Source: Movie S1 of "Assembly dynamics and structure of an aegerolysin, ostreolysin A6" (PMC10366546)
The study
The authors use high-speed atomic force microscopy (HS-AFM) and molecular dynamics simulation to study how ostreolysin A6 (OlyA6), an aegerolysin from oyster mushroom, behaves on a lipid membrane containing its high-affinity lipid receptor, ceramide phosphoethanolamine (CPE), and cholesterol. No cells are involved.

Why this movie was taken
It follows membrane-bound OlyA6 at higher magnification, after the protein was added to the imaging medium (final about 0.35 µM, in PBS, room temperature). The support is a planar d17:1/12:0-CPE/cholesterol (1:1) bilayer on mica. Nothing is labelled: colour is surface height, brighter being higher; in the paper's height images bare mica is the darkest level. Single panel. The scan was 200 nm × 200 nm, reduced to 191 nm × 170 nm by drift correction and cropping (about 1 nm per pixel). Scan speed 2 s per frame; the file contains many repeated frames. No clock or scale bar is visible in the frames supplied.

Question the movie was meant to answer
How is OlyA6 arranged on the membrane surface, and does that arrangement change over time or differ between regions?

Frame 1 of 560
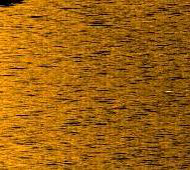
OlyA6 appears to blanket most of this supported membrane already, but the molecules are not yet resolved as an ordered array. OlyA6 is a small β-sandwich protein of about 15 kDa. From other work, it binds CPE, a sphingolipid abundant in insects, when cholesterol is present, and it serves as the membrane anchor for a partner, pleurotolysin B, which completes the transmembrane pore. No partner is mentioned here, so the experiment isolates the first step: how OlyA6 docks on its receptor, diffuses and packs with its neighbours.

The surface sits near one height, broken by short low dips elongated along the fast-scan direction. These would fit protein that shifts between or during scan lines, leaving brief gaps in a crowded layer, but feedback noise gives similar streaks, so mobility is only my inference. A single high spike may be a loosely attached molecule or debris touched by the tip. The gradual height fall across the field could be residual tilt rather than a difference in coverage.

At one corner the layer ends at a sharp low edge, probably a membrane border or defect exposing mica, though protein-free bilayer is possible. Later frames should show whether a repeating lattice emerges, and whether it does so everywhere or only in certain regions.

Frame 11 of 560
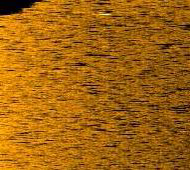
OlyA6 still covers the membrane without a resolvable lattice, and its short low gaps have not stayed put. The dips in the middle of the field now form a different pattern, with no gap I can follow from the earlier scan. This turnover fits bound OlyA6 shifting faster than the 2 s scan can capture, probably because each molecule rides on fluid lipid and is not yet locked to its neighbours. Line-to-line tip noise would also reshuffle, so the movie does not yet prove diffusion.

The low corner has roughly doubled in width and now has a continuous, curved border. Because this deep area persists while the shallow dips do not, it is more likely a real membrane edge, probably with mica beyond it, than a passing gap between proteins. Its growth could mean the edge is retreating, but residual drift bringing more of the defect into view is at least as likely, since no fixed landmark separates the two.

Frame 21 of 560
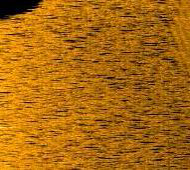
OlyA6 now forms two states side by side: along the field edge, away from the membrane defect, a wedge roughly 15 nm wide and 70 nm long has become smooth and nearly free of dips, while the rest of the layer still flickers. Faint parallel lines run through the wedge steeply across the fast-scan direction, about 6.6 nm apart, and the same spacing is missing from the flickering layer beside it. They are therefore probably rows of OlyA6 packed into an ordered array, although single molecules are not resolved.

This strengthens the earlier mobility reading. The same scan lines cross both regions, yet only one is streaky, so feedback noise alone cannot explain the dips.

The streaky surface gave way to the smooth patch between two consecutive 2 s scans. The defect's border shifted by only about 5 nm, so drift alone would not easily account for it. Probably mobile OlyA6 joined an array extending from beyond the field, its neighbours holding each newcomer in place, but nucleation cannot be seen here.

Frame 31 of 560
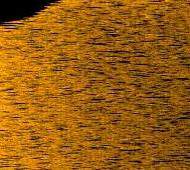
OlyA6 is again mostly in its unsettled, crowded state: the smooth wedge seen in the last scan has almost gone, and streaky layer now runs nearly to that side of the field, leaving at most a small calm strip at its far corner. OlyA6 may have come off the rim of an array and rejoined the mobile layer, as expected if contacts between neighbours are weak and reversible. However, the defect border has moved about 15–20 nm toward the wedge's side along the field edge. The view now ends about 130 nm beyond the defect, roughly where the array's rim lay one scan earlier, so drift alone could have carried a wedge this narrow out of sight. The wedge's disappearance therefore says little about loss of OlyA6, whereas its earlier appearance, with the defect almost still, is not explained this way.

Along the defect, the border has frayed into alternating high and low scan lines. Membrane-edge material, lipid with its bound OlyA6, is probably moving between successive lines, although the tip losing tracking at a steep step could do the same. Border retreat therefore remains unproven.

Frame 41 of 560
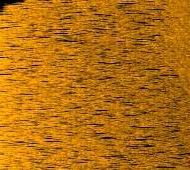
OlyA6 again shows two coexisting states: a calm, finely grained wedge has reappeared at the field edge away from the defect, about 25 nm across at its widest and tapering over some 75–100 nm, while the rest of the layer stays streaked with brief gaps. The simplest reading is that one OlyA6 domain lies mostly outside the view and has drifted back in. Over the same interval the defect shrank to a small corner, its border shifting tens of nanometres along the field edge in the direction that would bring the wedge into view. The rim is now about 140 nm from the defect, no closer than at frame 21, so these last scans show no net growth and drift probably caused both the loss and the return.

Since the start, however, the array has probably advanced. At frame 1 a similarly small corner of defect was in view, yet no calm wedge was. If that defect is a fixed landmark, OlyA6 has joined the array over at least 25 nm in about 8 s. The wedge also carries rows with the spacing seen at frame 21, again missing from the mobile layer, which supports OlyA6 held by its neighbours in an ordered array.

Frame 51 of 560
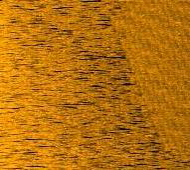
OlyA6 now shows its two states clearly: a calm domain reaches some 65–70 nm into the field at its broadest and runs along most of that side, meeting the flickering layer at a slanted, uneven border. Dips crowd right up to that border and largely stop there within a few nanometres, on the same scan lines, so OlyA6 probably switches abruptly from mobile to held by its neighbours. No obvious height step separates the states, suggesting packing differs more than coverage or thickness. The domain carries an oblique lattice, with rows about 14 and 6.6 nm apart, that is absent from the mobile layer. This makes the calm state a two-dimensional OlyA6 crystal, although single molecules remain unresolved. A finer upright striping, about 5 nm apart, crosses both states alike and is instrumental.

The border has moved about 40 nm into the mobile layer while the membrane defect has left the view, again the paired shift that drift predicts. Mobile OlyA6 may also be joining the rim, but without the defect as a landmark, this interval cannot separate growth from drift.

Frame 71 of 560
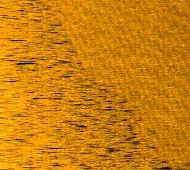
The held OlyA6 domain now fills roughly two-fifths of the view, up from about a quarter, at the expense of the mobile layer. Its border has shifted unevenly: about 60 nm at one end, but very little at the other, where flickering dips still fill the corner. OlyA6 could be joining the rim faster along some stretches than others, as expected if a newcomer binds more firmly at a step in the array, where it touches more neighbours.

Drift needs no such preference, though. A ledge in the border, distinct midway through the interval, travels diagonally about 30–40 nm by its end, with the border on either side keeping roughly its slope. That is what a fixed, kinked domain sliding through the view would look like, and the defect's border has moved about as far between two scans. With the defect out of view, this interval cannot divide the gain between growth and drift.

Inside the domain, dips remain rare across its whole width and the lattice continues, which suggests that OlyA6 stays locked far behind the rim. A small low patch just behind the border may be a local packing fault, but it is seen in only one scan.

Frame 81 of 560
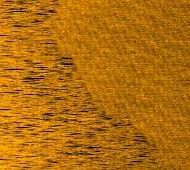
The held OlyA6 domain has gained more ground from the mobile layer, but only along part of its rim. The ledge in the border now lies roughly 25 nm further into the flickering region and the far corner has calmed, while the rim at the opposite end has stayed put or slipped back by a few nanometres. OlyA6 joining preferentially at the ledge, where it meets more neighbours, could produce this. A rigid slide of the same kinked domain fits almost as well, since the slopes beside the ledge are largely preserved, so growth and drift both stay open.

The mobile layer now shows more and deeper dips, right up to the rim, whereas the domain stays even. Mobile OlyA6 may be more loosely packed here, but a change in tip tracking could also deepen them. The low patch behind the border is not evident now, so it does not support a lasting packing fault.

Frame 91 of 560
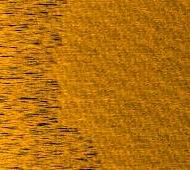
The held OlyA6 domain has expanded again, from a little over half of the view to about two-thirds, and its advance has a clear pattern. The kink where the rim turns outward has moved some 65–75 nm along the rim in one 2 s scan, while the straight stretch behind it has stayed within a few nanometres and slipped back slightly at its far end. Mobile OlyA6 next to that stretch still flickers, yet ahead of the old kink a strip 20–50 nm wide has gone calm.

This is how a two-dimensional crystal would grow if OlyA6 joined at kinks, where it touches more neighbours, and rarely started a new row on a flat edge. Drift parallel to the straight rim would look similar, but it would have to be several times larger than any shift in that direction that the defect has made between scans, so growth is the better reading.

Newly calm areas show almost no dips and carry the same lattice, so OlyA6 there is apparently held as firmly as in older parts of the domain.

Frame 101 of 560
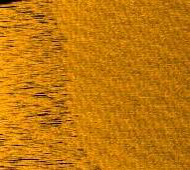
The held OlyA6 domain has grown at the mobile layer's expense since early in the movie, because a landmark has returned. A deep low edge, like the membrane defect seen earlier, re-enters at a corner on the mobile side, and the domain's rim now lies only about 30–40 nm from it along the field edge. At frame 41 a similarly small corner of defect was in view, yet the rim lay about 140 nm away. If this is the same, roughly stationary defect, drift cannot explain the gain: OlyA6 joined the array over about 100 nm in 12 s, or 8–9 nm per second on average.

Over this interval the change is smaller and mixed. Mobile OlyA6 has regained roughly 5–15 nm along the middle of the rim, while the domain has gained about 10 nm at both ends. The sharp kink has softened into a slope. OlyA6 may be leaving some rim sites while joining others, as weak, reversible contacts would allow, though residual drift and the ragged border make such small shifts uncertain.

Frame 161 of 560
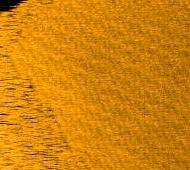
The held OlyA6 domain has expanded again, from just under two-thirds of the view to about four-fifths, and with the defect in view throughout this is good evidence for real growth. The rim wavered at first, with small bays of flickering OlyA6 opening and closing for little net gain. In the last scan it then advanced about 25–40 nm along the half nearest the defect, but only about 5–15 nm along the rest, and calm protein now almost reaches the field edge on the defect's side. The defect stayed in view and even enlarged by several nanometres. Drift that carried the rim this way should have carried the defect out, unless its border retreated by a matching amount.

Mobile OlyA6 is probably being captured at the rim, with reversible contacts producing the wavering. New protein from solution may fill gaps and favour packing, but its arrival is not visible. Because the largest late advance came along a fairly straight stretch, growth is less confined to kinks than I proposed at frame 91. A remnant of mobile layer still flickers ahead of the rim.

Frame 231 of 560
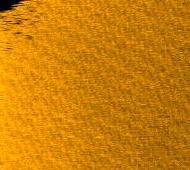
The held OlyA6 domain has taken over almost the whole view, and the mobile layer survives only as a pocket beside the membrane defect. The domain first lost ground: flickering OlyA6 spread to about 45–50 nm from the side near the defect and rejoined the mobile strip beyond. That strip then narrowed, broke up and disappeared away from the defect. Because the defect is about the same size at both ends of the interval, drift alone is unlikely to explain the final loss, so capture of mobile OlyA6 by the array is now the better reading.

The pocket beside the defect did not shrink in step. It wavered and still reaches some 35–40 nm along the membrane edge, further than at frame 161. OlyA6 there is probably harder to lock in place, perhaps because a fluctuating edge offers neighbours on only one side. Tip disturbance at that steep border could also contribute. Inside the domain I see no comparable reopening, so loss of held protein appears to occur mainly at the rim.

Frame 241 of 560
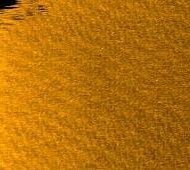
The held OlyA6 domain has tightened around the last mobile pocket from one side only. Along the field edge running away from the defect, flickering dips now stop about 30 nm from the corner instead of about 50 nm, and the isolated dips furthest out have gone calm. Along the adjoining side they have spread slightly, from roughly 38 to 48 nm. The defect looks only 3–7 nm smaller, so simple drift explains neither the larger retreat nor the opposite shift. OlyA6 is probably still joining and leaving the array around this pocket, but changes of this size lie within its earlier wavering, so I would not call it steady growth.

The pocket stays attached to the membrane edge, which supports my idea that OlyA6 is harder to lock in there. That border is frayed into alternating high and low lines, so either moving edge material or poor tip tracking may contribute. The rest of the domain shows no reopening.

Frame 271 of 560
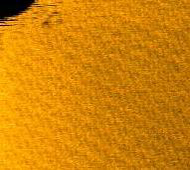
The held OlyA6 domain keeps nearly the whole view, and the last mobile OlyA6 is confined to a band along the membrane edge, where locking is reversible. Beside one stretch of edge, flickering dips first spread to about 50 nm from the corner, then withdrew to about 27 nm, leaving only some 8 nm of frayed layer next to the defect. The defect grew throughout, so drift in its direction cannot explain that withdrawal; OlyA6 was probably released from the rim and recaptured. The calm protein so near the edge also means that the edge does not by itself prevent locking, as I had suggested.

Along the adjoining side, the band kept its width of roughly 28 nm while the defect's reach grew from about 20 to 35 nm, so here drift, or membrane retreat with its mobile fringe, suffices. A small round dip in the band may be missing protein, but it appears in only one scan. The domain interior did not reopen.

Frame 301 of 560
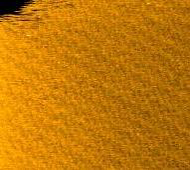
The held OlyA6 domain gains no lasting ground over this interval, while the last mobile OlyA6 keeps redistributing around the membrane edge. Along the side where the domain had closed in, flickering dips reopened to about 40 nm from the corner and then withdrew to about 22 nm. Along the adjoining side, they first drew back from about 62 to 48 nm and then spread to about 73 nm. The defect is only a few nanometres smaller, and one drift direction cannot easily produce opposite swings of this size.

OlyA6 is probably being released and recaptured at different stretches of the rim, close to a local balance rather than in steady growth. The pocket may persist because edge material keeps disturbing its neighbours: the border is frayed again, although poor tip tracking there could exaggerate both effects.

Farther inside, OlyA6 remains calm and keeps the same lattice spacings and orientation it had when it first filled the view, so loosening is still confined to the fringe and the interior behaves as one stable crystal. Individual molecules are still not resolved.

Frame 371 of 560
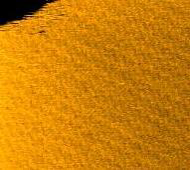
The mobile OlyA6 has been squeezed between the held domain and the membrane edge. The defect lengthened slowly at first and then quickly, from about 34 to 57 nm along one side and 16 to 26 nm along the other. The outer limit of the flickering stayed within its usual wavering, so on the longer side the fringe fell from nearly 40 to about 10 nm wide. A rigid slide would have carried rim and defect together. Either the edge retreated into the fringe, or drift brought the defect in while the array captured mobile OlyA6.

Midway, low spots opened where the pocket meets the domain, including one round hollow about 10 nm across. They rearranged and mostly closed, so they probably mark brief losses of OlyA6 at the rim, later refilled. One small hollow remains.

The membrane edge is also less frayed, perhaps because held OlyA6 now steadies it, though better tip tracking could contribute. The interior remains calm.

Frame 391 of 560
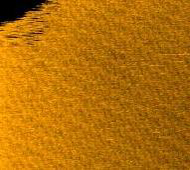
Held OlyA6 has been released next to the membrane edge, so the squeeze on the mobile pocket at frame 371 was temporary. Along the side where the fringe was thin, flickering dips now reach about 45 nm from the corner instead of about 31 nm, while the defect keeps nearly the same depth of 24–25 nm. Drift would have moved both, so the domain probably lost some 15 nm of its rim here. Most of this loss came in the first half of the interval, then the rim nearly held.

The small hollow lay where the flickering then spread. A vacancy may have left neighbouring OlyA6 with fewer contacts and started the release, but one case cannot show cause. Along the adjoining side, the defect shortened by about 8–10 nm and the outer flickering withdrew by about 5 nm, which slight drift or membrane refilling could explain.

The edge is frayed again beside the enlarged pocket, in keeping with held protein steadying it, though tip tracking could contribute. The domain interior stays calm.

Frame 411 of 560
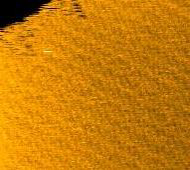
Held OlyA6 has locked across the middle of the mobile pocket and split it in two, even as the domain loosens at both flanks. The middle, which flickered some 25–30 nm deep, first thinned to a band along the membrane edge, then went calm, so held protein now lies almost directly against that border. Meanwhile flickering along the two field edges spread outward, from about 45 to 56 nm on one side and in two similar steps from 60 to 85 nm on the other. The defect grew by only 3–5 nm, and drift cannot both close the centre and widen the flanks, so OlyA6 was probably captured in one place and released in others.

This supports the view that the membrane edge does not by itself prevent locking, and fits a local balance between joining and leaving. In the newer flank pocket, dips line up along a slanted front, perhaps a rim following a lattice row, but this arrangement appears in only one scan.

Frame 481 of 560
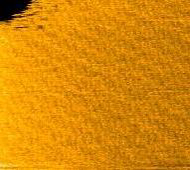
The held OlyA6 domain has closed both flank pockets, but its bridge across the middle did not last. Along one field edge, the outer flickering withdrew early from about 85 to 60 nm while the defect barely changed. Along the adjoining edge, it fell unevenly from about 56 to 42 nm while the defect grew slightly, so OlyA6 was probably captured at both flanks. In between, dips reopened along the membrane edge and rejoined the pockets into one fringe, so OlyA6 locked there earlier was probably released again. This fringe then thinned, and by the next-to-last scan calm protein lay almost against the membrane edge, with only a few dips and one small hollow left.

In the last scan, the defect shrank abruptly from about 51 to 31 nm along one side and from 34 to 21 nm along the other, as a rigid drift of the whole surface would produce. Dips and a hollow returned beside it at the same time. Drift moves edge and array together, so the renewed gap between them suggests that OlyA6 loosened there, or that lipid refilled the edge with mobile protein.

Loosening remains confined to the fringe: no dips open in the interior.

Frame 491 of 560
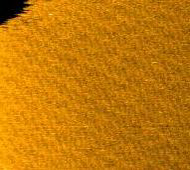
The held OlyA6 domain has closed most of the remaining mobile fringe and now lies almost against the membrane edge. Along one field edge, clear dips stop about 34 nm from the corner instead of about 57 nm, while the defect shortened only from roughly 33 to 27 nm. The small hollow and the long dip beside it have also gone. Along the adjoining side, the defect lengthened by about 3 nm and a few dips remain within some 5 nm of it. Such small, opposite edge shifts cannot explain the larger loss of flicker, so mobile OlyA6 was probably captured at the rim and the vacancies filled. Earlier closures here reopened, so this may be another swing of the local balance.

The edge remains frayed although calm protein now borders it, which weakens my suggestion that held OlyA6 steadies it; edge lipid may keep fluctuating, or the tip may track the steep step poorly. The interior stays free of dips.

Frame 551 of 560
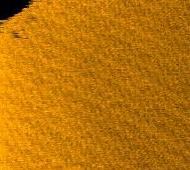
The held OlyA6 domain keeps the ground it won beside the membrane edge, and the mobile fringe does not return as a continuous band. OlyA6 there is instead lost in small patches: short dips opened close to the edge, shifted, mostly closed, reopened more clearly as the defect briefly widened, then closed again. The latest is a hollow roughly 10 nm long, lying 15–20 nm behind the edge with largely calm protein between. It is shallower than the defect, so it probably marks a few missing or loosened OlyA6 molecules over intact bilayer, though a narrow pit could also keep the tip from reaching mica.

The defect ends within about 5 nm of its earlier size, so net drift does not explain the brief openings. Flicker has stayed within about 50 nm of the corner for some 12 s, so the closure seen at frame 491 has held longer than the earlier ones, although the edge may still swing. The packed array probably tolerates and refills vacancies near its margin, while its interior remains free of comparable dips.

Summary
OlyA6 docks on CPE/cholesterol membrane and, already crowded, passes from a mobile layer into a two-dimensional crystal. Each scan is held for ten file frames, so ten frames are about 2 s and the movie spans nearly 2 min, if no scans were left out. At frames 1–11, short dips reshuffled completely between scans, probably OlyA6 moving faster than the scan. A calm, ordered domain entered from the far side by frames 21–41, its edge shifting in and out of view partly through drift. It covered about a quarter of the view at frame 51, two-thirds at 91 and four-fifths at 161. Between 41 and 101 its rim closed from about 140 to 30–40 nm from a membrane defect of similar size, so OlyA6 joined the array at roughly 8–9 nm per second. Between 161 and 231, the rim retreated and then advanced over nearly the whole view. From 231 to 491, OlyA6 beside the membrane edge repeatedly loosened and locked again. By 551, only small, transient dips remained near that edge.

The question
The movie answers this largely. OlyA6 arrangement differs between regions: at frame 51, flickering and calm layers meet within a few nanometres on the same scan lines, and only the calm one carries a lattice. That lattice is oblique, repeating about every 14.4 nm and 10.5 nm at an angle near 75°, and keeps its spacing and orientation to the end. One repeat, about 146 nm², has room for several 15 kDa molecules. Single molecules are not resolved, and drift or scanner distortion could skew the cell, so I do not assign its symmetry. The arrangement also changes over time: mobile protein fills the view at frame 1, retreats to one side by 161 and nearly disappears by 551. Drift confuses individual steps, but comparison with the defect shows that the overall gain is real, provided that the defect is a roughly fixed landmark.

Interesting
1. OlyA6 switches state abruptly without an obvious height step (frame 51). This looks like a two-dimensional fluid meeting a crystal at similar coverage. I am confident that the calm state is ordered, and fairly sure that the other is mobile. Faster, molecular-resolution HS-AFM could test this, with single-molecule tracking of labelled OlyA6 on both sides.

2. OlyA6 locks and releases reversibly at the rim, with opposite changes on neighbouring stretches (frames 301 and 411), yet a kink can run 65–75 nm along the rim in one scan (frame 91). Weak lateral contacts near local balance, with firmer binding at kinks, could produce both. Confidence is moderate, because drift and tip force interfere. Varying protein concentration and force, or mutating contact residues, should shift the balance.

3. Loosening persists beside the membrane edge, finally as small openings that close again (frames 371–551), while the interior shows no comparable reopening. Edge fluctuations or missing neighbours may destabilise the array there. Another membrane-bound protein, annexin V, also rearranges at lattice borders and around small membrane defects without bridging them (PMC6957514). Confidence is low to moderate, since calm OlyA6 also borders the edge and tip tracking is poor there. Comparing defects made deliberately in the array interior with natural edges, at several scan directions and forces, would separate these explanations.

